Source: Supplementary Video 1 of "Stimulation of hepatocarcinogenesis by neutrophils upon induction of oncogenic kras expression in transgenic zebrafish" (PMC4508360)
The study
The authors use transgenic zebrafish larvae in which doxycycline switches on oncogenic kras (G12V) in hepatocytes, an inducible liver cancer model. They image neutrophils in the transparent larvae and alter them with drugs and morpholinos to test how neutrophils respond to the oncogenic liver and what role they have in early liver cancer.

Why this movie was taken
It is part of the description of neutrophil movement, and is compared with a second movie of a kras-negative sibling also given doxycycline. It shows a live kras+/lyz+ larva at 8 days post-fertilization; doxycycline induction in the study started at 3 days. Green is EGFP-kras in hepatocytes and marks the liver; red is DsRed in neutrophils (lysozyme C promoter). Single panel, fluorescence over a greyscale image of the larva. Confocal time-lapse covering 1 hour in total; the frame interval is not stated, and no clock or scale bar is visible in the frames supplied.

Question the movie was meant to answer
How do neutrophils move within the kras-expressing liver and in the area surrounding it?

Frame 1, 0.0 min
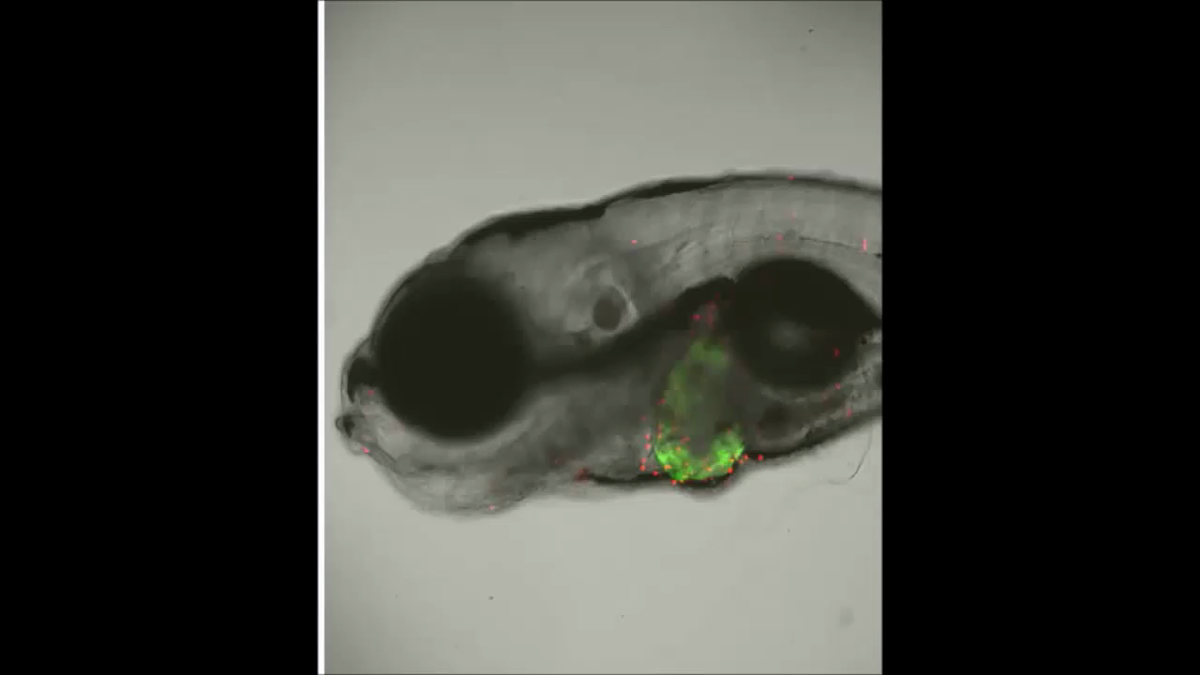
Hepatocytes in this larva are expressing oncogenic kras, and neutrophils are already gathered at the liver. Doxycycline drives EGFP-kras(G12V) in hepatocytes, where the locked-on GTPase keeps growth signalling active; induction in the study began about five days earlier. The liver lies behind the heart region and in front of and below the swim bladder. EGFP is strongest in its ventral part and weaker dorsally, where overlying tissue and depth may dim it, so this need not mean less kras there.

Neutrophils, reported by lyz-driven DsRed, normally arise in blood-forming tissue, patrol the body, and crawl toward chemokines and damage signals. Here they are dense over the ventral liver, along its anterior edge and on the adjacent ventral body wall, but sparse in the head, trunk and gut region. A fainter group above the liver may lie in the kidney marrow, a neutrophil source at this age. The clustering fits recruitment by signals from kras-expressing tissue, though one frame cannot separate attraction from retention, nor cells inside the liver from those above it. The kras-negative sibling is needed to show how much depends on kras. The coming hour tests whether these neutrophils stay, patrol the liver, or exchange with its surroundings.

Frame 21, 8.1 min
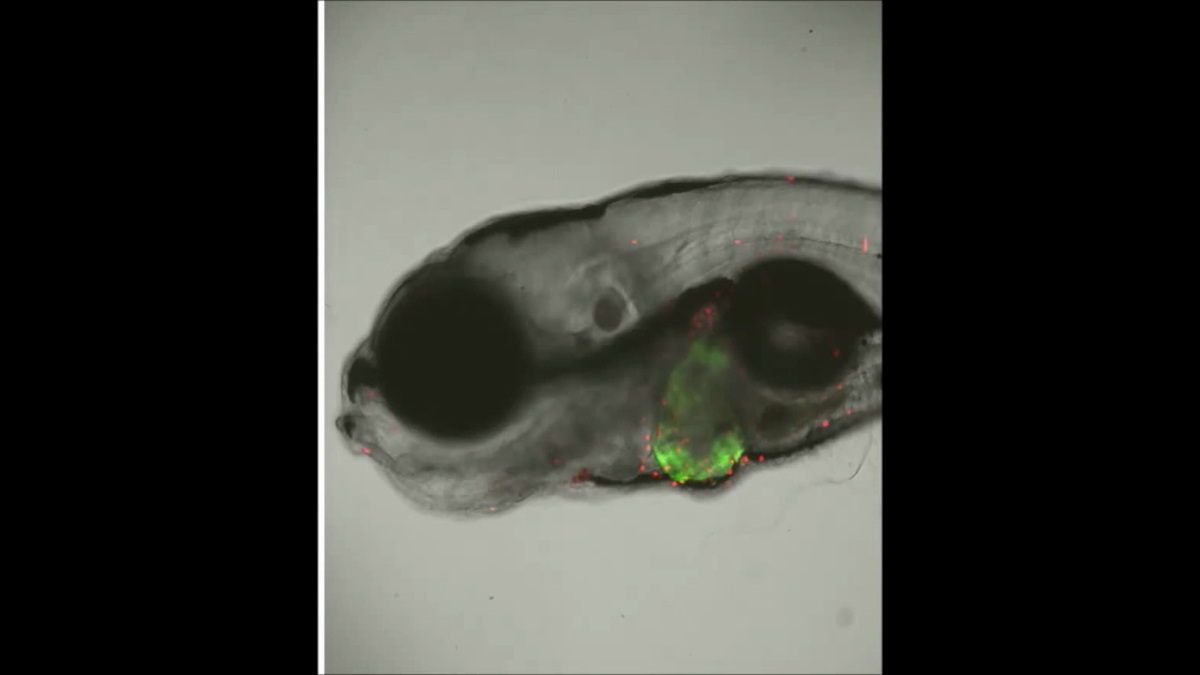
The neutrophils at the oncogenic liver are mostly staying put. The short row along the liver's anterior edge and the cells along its ventral rim and adjoining body wall keep nearly the same places for eight minutes. Neutrophils crawling in other zebrafish tissues typically cover several cell lengths in that time, so these are probably adhering or held by local signals from the kras-expressing tissue; dwelling supports retention but does not rule out earlier attraction.

Elsewhere, neutrophils come and go. Single cells appear above the swim bladder, along the trunk axis, and on the ventral side of the gut behind the liver, often in only one or two frames. Some are probably carried in blood, because crawling cells should leave a more continuous path, but their identities cannot be followed. The group above the liver also changes its pattern, consistent with cells shifting through kidney marrow or nearby vessels, though changing focus could contribute. No cell can be traced into the liver, and EGFP-kras expression looks unchanged.

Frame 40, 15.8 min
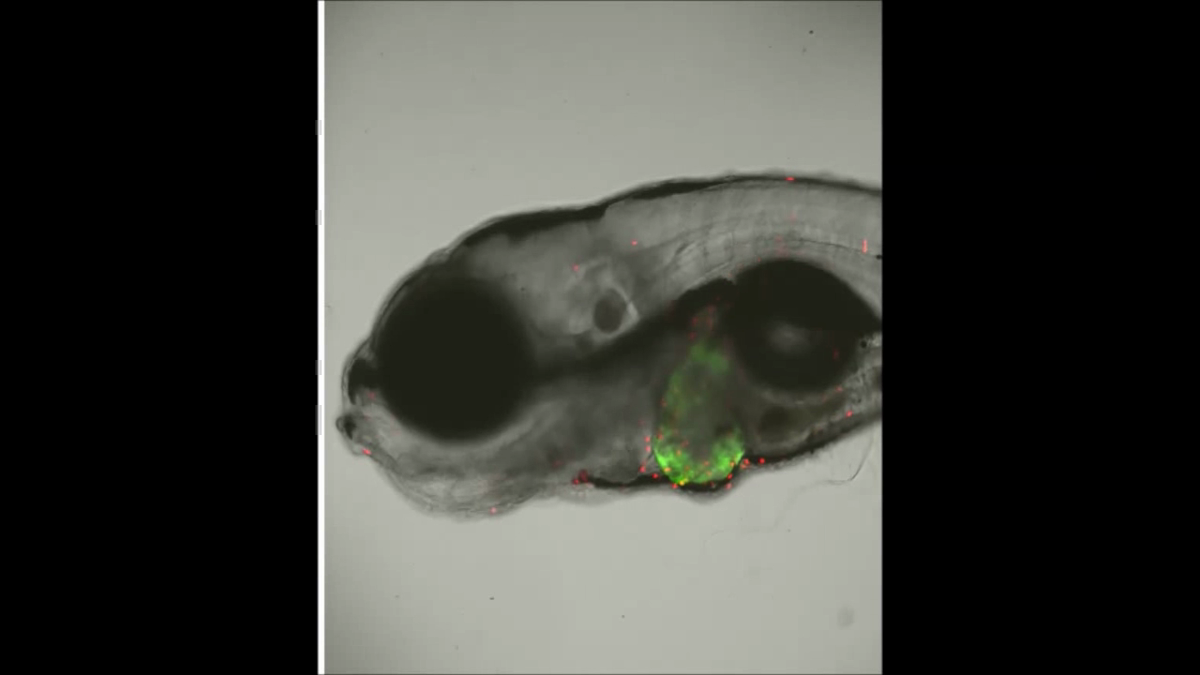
Neutrophils at the oncogenic liver continue to dwell, with movement confined to local repositioning. The anterior row barely moves, while along the posterior ventral rim and adjoining body wall the cells shift by less than a cell diameter. This looks like adherent cells probing or crawling slowly along the margin, which fits local retention; no neutrophil can be followed into or out of the EGFP-kras region, though one shows over its ventral part at 14.2 minutes only.

Away from the liver, traffic continues. Below the gut, neutrophils show at 8.5, 9.3, 11.8 and 13.0 minutes, each once and spread over about six cell diameters in no steady order, so these are probably successive cells carried in a gut vessel. Others flash above the swim bladder at 8.5, 9.7, 12.2, 14.2 and 15.4. One along the trunk axis holds for about a minute, then leaves. Another appears near the ear at 10.9, shifts about two cell diameters within a minute and then stays put, so it probably arrived quickly and arrested; lodging is therefore not unique to the liver. The group above the liver flickers and ends dimmer, without traceable departures.

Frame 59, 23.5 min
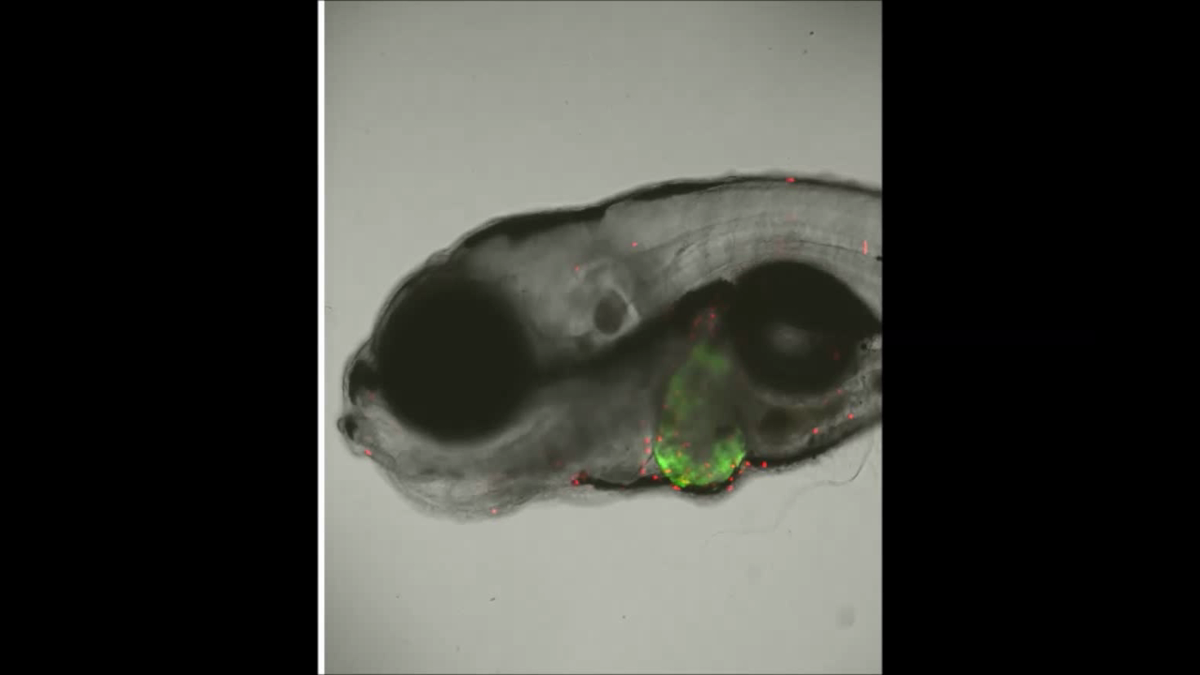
Neutrophils at the oncogenic liver are still dwelling. The anterior row and the cells along the ventral rim and body wall keep their order and spacing, apart from a slight shift shared with the whole larva. Points of DsRed overlying the EGFP-kras hepatocytes also stay close to where they were, so firm adhesion or local retention looks more likely than rapid exchange. Single neutrophils do show briefly over the ventral liver at 19.5 minutes and at its upper anterior margin at 20.3, so some cells may pass through, though depth hides whether they are in the liver or over it.

Around the liver, passage continues. Neutrophils flash above the swim bladder at 16.2 (two at once), 16.6, 18.6 and 20.7 minutes, and below the gut at 17.0 and 23.5, each in one exposure, which suits blood-borne cells better than crawling ones. Beneath the heart region, a neutrophil becomes distinct by about 18 minutes as the ventral wall there sharpens, so it may have come into the imaged depth rather than arrived. The group above the liver dims and brightens without spreading, and the neutrophil near the ear remains lodged.

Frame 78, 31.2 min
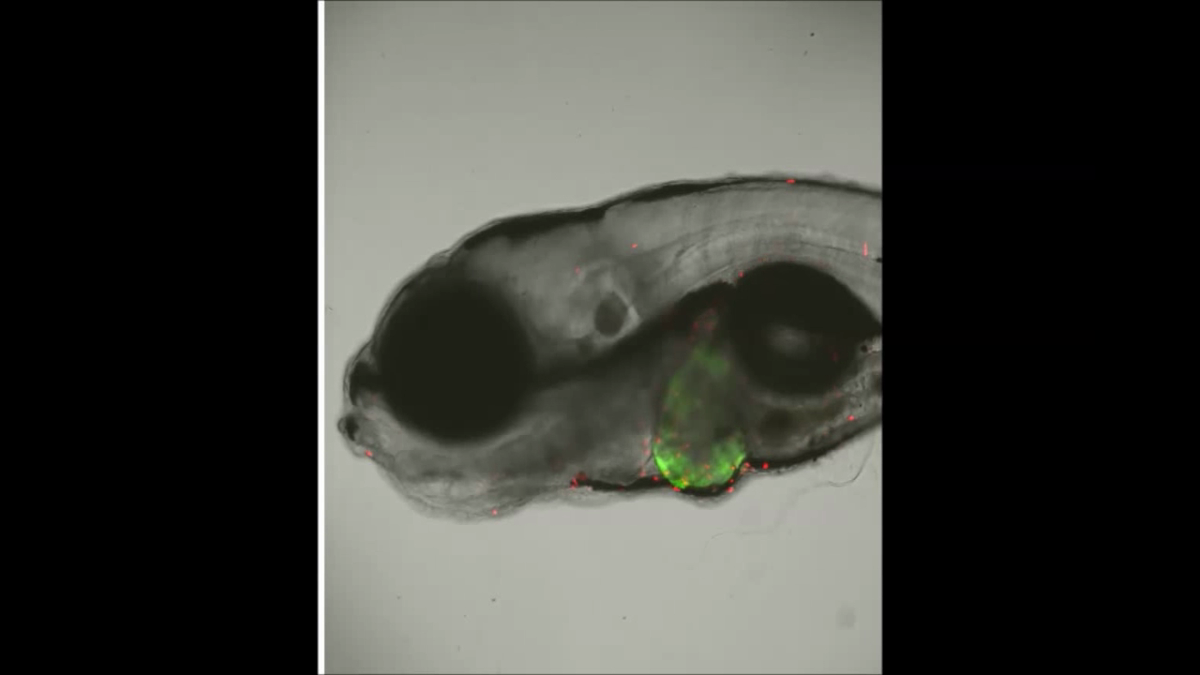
Neutrophils at the oncogenic liver continue to hold their positions, now for about half an hour. Along the ventral rim and adjoining body wall they shift by no more than about a cell diameter, and the DsRed points over the EGFP-kras hepatocytes keep their arrangement. The anterior row also stays in place, but from about 28 minutes its cells dim to roughly half their earlier brightness. Fading without displacement suggests a change of depth more than departure. I see no traceable entry or exit; a brief sighting at the liver's upper anterior margin at 25.1 minutes could be a passing cell.

The mobile neutrophils are elsewhere. Above the swim bladder they show at 25.1, 25.9, 28.0, 30.4, 30.8 and 31.2 minutes, each at a new place along the same narrow band and gone by the next exposure. That band follows the course of the large trunk vessels and the kidney, so these are probably blood-borne. Below the gut, one shows faintly at 25.5 minutes and another at 30.0, about four cell diameters apart, again as if carried past, while a neighbouring neutrophil stays lodged.

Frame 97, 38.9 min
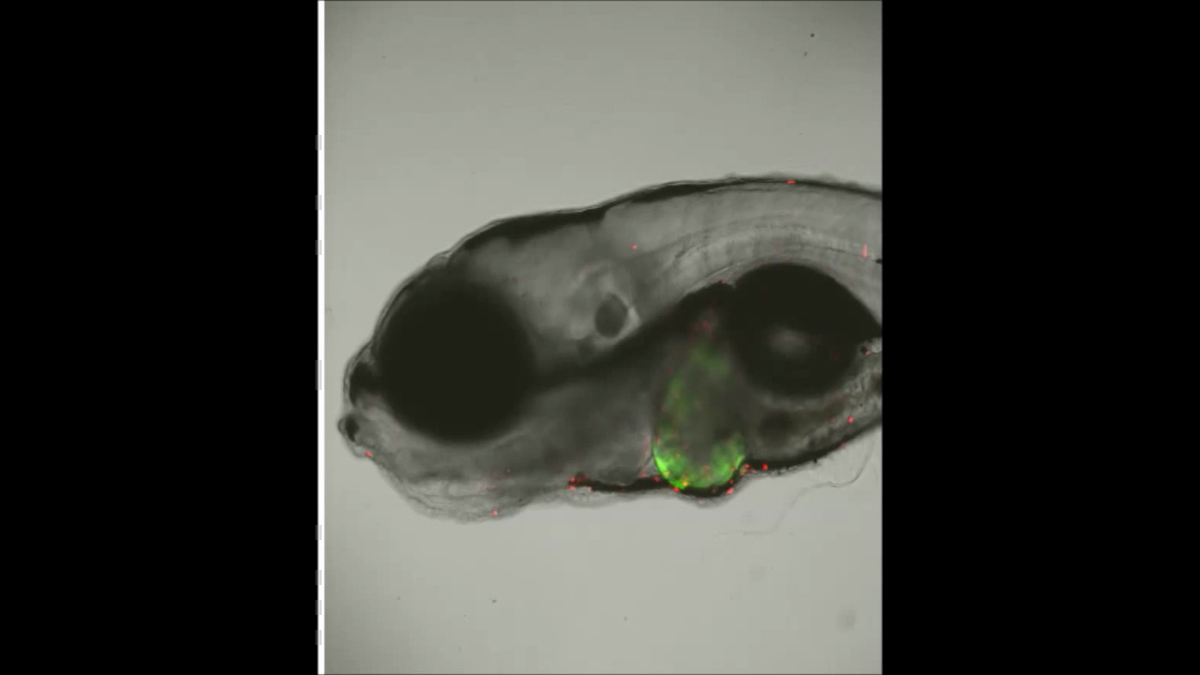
Most neutrophils at the oncogenic liver remain retained, with cells along the ventral rim and adjoining body wall still in place and DsRed points over the EGFP-kras hepatocytes shifting only slightly. The anterior row keeps fading until little is left by 38.9 minutes, yet its cells dim where they are, and the nearby heart region blurs while the ventral wall sharpens. A drift in imaged depth therefore explains this better than crawling away. A neutrophil near the ear also fades in place and is lost by about 35 minutes, probably for a similar reason.

Traffic around the liver is busy. At least ten sightings fall above the swim bladder, two at once at 31.6, 33.2 and 36.5 minutes, and none persists, consistent with transport in blood. Below the gut, neutrophils show once each at 32.8 and 33.6 minutes, and another appears just behind and above the liver's posterior rim at 33.6. In other larvae the subintestinal vein runs along the gut and drains into the liver as the hepatic portal vein (PMC4689221), so these cells may be riding that route toward the liver, though no single cell can be followed along it.

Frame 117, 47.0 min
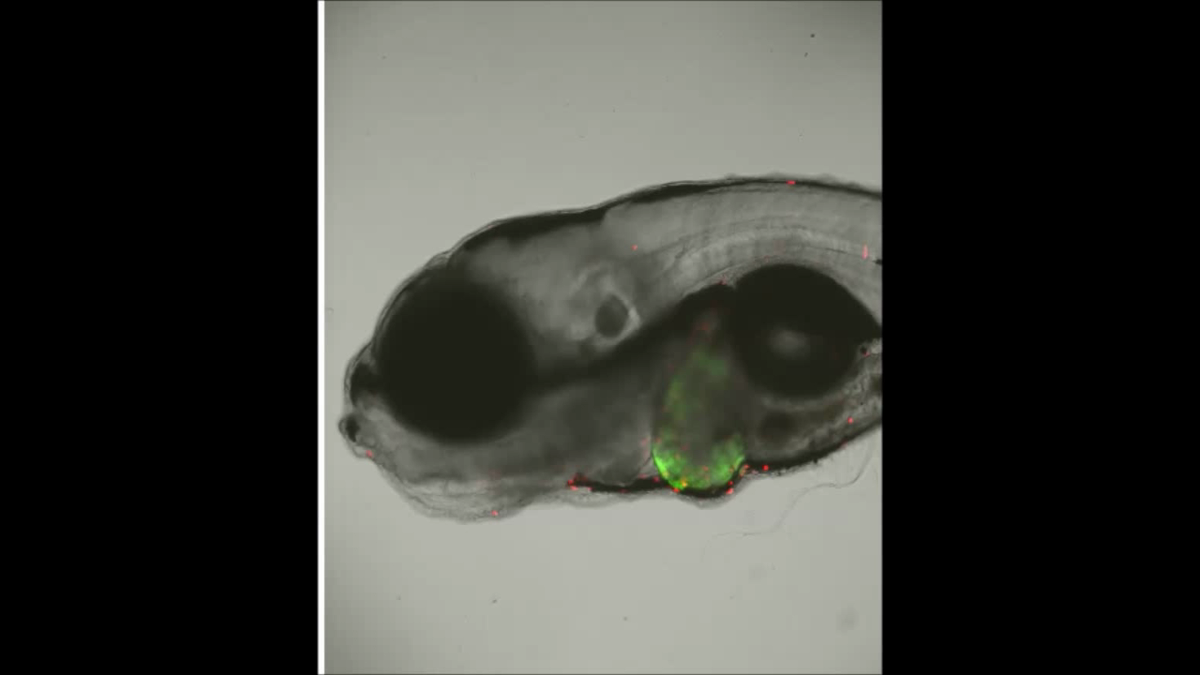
Neutrophil retention at the oncogenic liver now extends to about 47 minutes. Cells along the ventral rim and body wall keep their order, including the bright one just behind the liver, and DsRed points over the EGFP-kras hepatocytes change little. The anterior edge fades slightly further without any cell moving off, so it gives no sign of a wider departure. Firm adhesion or local chemokine cues could hold these cells, but the movie cannot tell which.

Traffic continues above the swim bladder, with sightings about once a minute on average: at 39.7, 40.9, 41.4, 42.2, 43.0, 45.0, 45.8 and 46.2 minutes, scattered forward and back along one band and replaced at each exposure. Separate blood-borne cells fit this better than one traveller. Below the gut, neutrophils show at 40.5, 43.4, 44.6 (two at once) and 45.8 minutes, spread over about five cell diameters, while one neighbour stays lodged. Two together, and new positions each time, argue for a stream of passing cells rather than one local cell crossing the imaged depth. The remaining neutrophil near the ear stays lodged.

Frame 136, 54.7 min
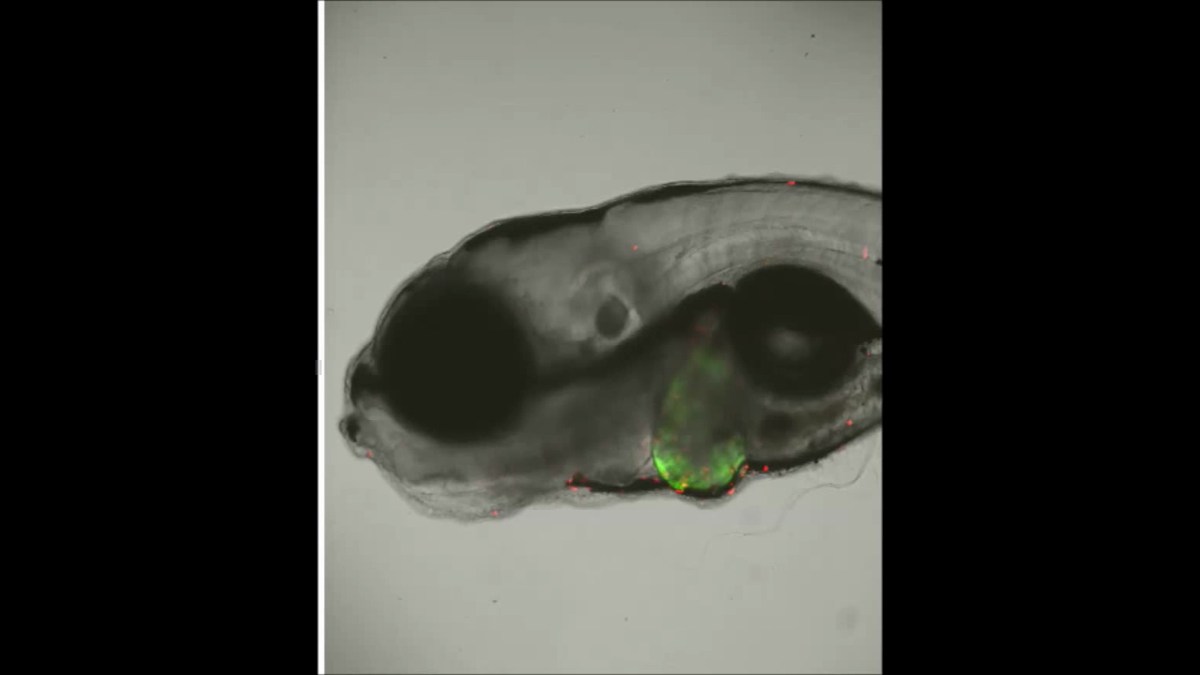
Neutrophils at the oncogenic liver remain retained to nearly 55 minutes. Cells along the ventral rim and body wall, including the bright one just behind the liver, keep their places, and DsRed points over the EGFP-kras hepatocytes barely rearrange. The anterior edge stays faint. With no traceable entry or exit, the cluster probably formed before the movie and turns over slowly, if at all.

Above the swim bladder, single neutrophils appear at 48.2, 48.6, 51.1, 52.3 and 52.7 minutes. They do not advance in one direction: the cell at 48.6 lies farther forward than the one before it, and at 52.7 a neutrophil is again some seven cell diameters ahead of the one seen half a minute earlier. Successive blood-borne cells, each caught once, explain this more simply than one cell rolling along a vessel wall. Below the gut, neutrophils show at 50.3 and, closer to the liver, at 52.3 minutes, again once each, while their neighbour stays lodged.

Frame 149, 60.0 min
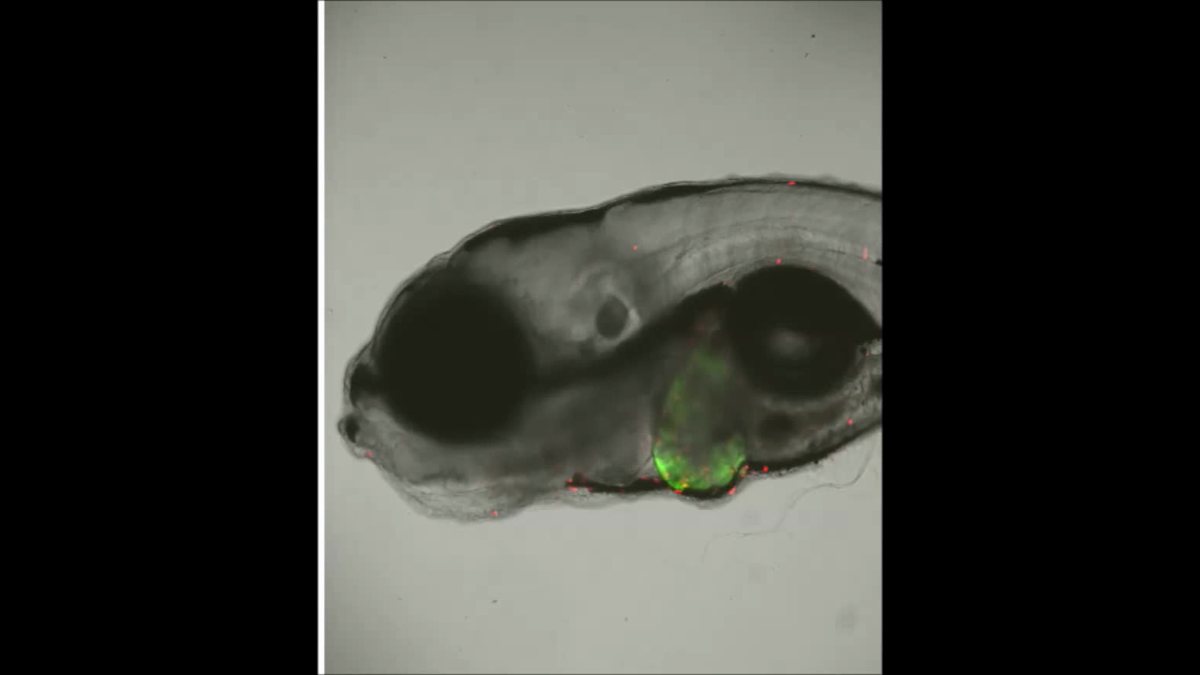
The hour ends with neutrophils still retained at the oncogenic liver. Cells along the ventral rim and body wall, including the bright one just behind the liver, hold their places, and DsRed points over the EGFP-kras hepatocytes keep their arrangement. No neutrophil has been traceable into or out of the liver, so slow turnover of an already recruited population remains the best reading, with confined probing possible.

Above the swim bladder, neutrophils show at 55.1, 57.2, 58.0, 59.2 and 60.0 minutes. The last two lie at almost the same spot, but in the exposure between them only the faint trace that video compression leaves after a passing cell remains. They are therefore more likely two cells passing one point in a vessel than one arrested cell.

Neutrophils near the ear, below the gut and along the back also stay lodged, so dwelling alone does not mark the liver; their density there does. Whether kras causes that clustering rests on the kras-negative sibling.

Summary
Doxycycline makes hepatocytes express EGFP-kras(G12V), which keeps growth signalling active. Oncogene-expressing tissue can release chemokines that neutrophils crawl toward and adhere near, but no such signal is labelled here. DsRed neutrophils were already dense around the ventral liver at 0 min, so any recruitment mostly came before the movie. Through 60 min, neutrophils along the posterior ventral rim and body wall kept their order, beyond a drift shared with the larva, and points over the EGFP hepatocytes moved about a cell diameter or less. The anterior row faded in place from about 28 to 39 min, while neutrophils beneath the heart region became more distinct; the heart region blurred and the ventral wall sharpened meanwhile, so drifting depth probably explains much of both. Above the swim bladder about fifty brief sightings fell along one band, and more than fifteen below the gut, almost all lasting one exposure (about half a minute), as expected of cells carried in blood. EGFP dimmed mildly, more dorsally than ventrally, which depth or bleaching could cause, so it gives no clear sign of changing kras expression.

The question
Within and over the kras-expressing liver, neutrophils mostly dwell or make shifts of about a cell diameter; comparing 0, 15.8, 31.2, 47.0 and 60.0 min shows this best at the posterior ventral rim. Around it, two behaviours coexist: lodged cells at the anterior edge, ventral wall, gut, back and ear, and fast passage above the swim bladder and below the gut. No neutrophil can be followed into or out of the liver, though single exposures show cells briefly over it or just behind it. In the kras-negative sibling, neutrophils also sit still at the anterior edge and ventral wall, so those sites are not specific to kras. Its liver, unmarked, has only a few neutrophils at a time, against well over a dozen here, and some crawl several cell diameters. This comparison of one larva each fits kras-dependent accumulation and retention but cannot prove it. Depth is unresolved, so "within" cannot be separated from "over".

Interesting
First, neutrophils over the oncogenic liver stay put while at least two in the sibling's probable liver region crawl. Oncogenic liver may hold neutrophils as well as attract them. Confidence is moderate with one larva each; tracking z-stacks of several siblings would test it.

Second, the cells flashing below the gut lie along a line toward the liver. In other larvae the subintestinal vein drains into the liver as the hepatic portal vein (PMC4689221), so blood may deliver neutrophils by this route. I am fairly sure they pass quickly but unsure of the vessel; fast imaging with an endothelial reporter would show it.

Third, the retaining signal is unknown. Around Kras-transformed astrocytes in zebrafish, neutrophil recruitment needs Cxcr1 and not Cxcr2 (PMC6125480), so testing both receptors in the liver would be informative. The anterior fading should not be read as differing adhesion until depth is controlled.

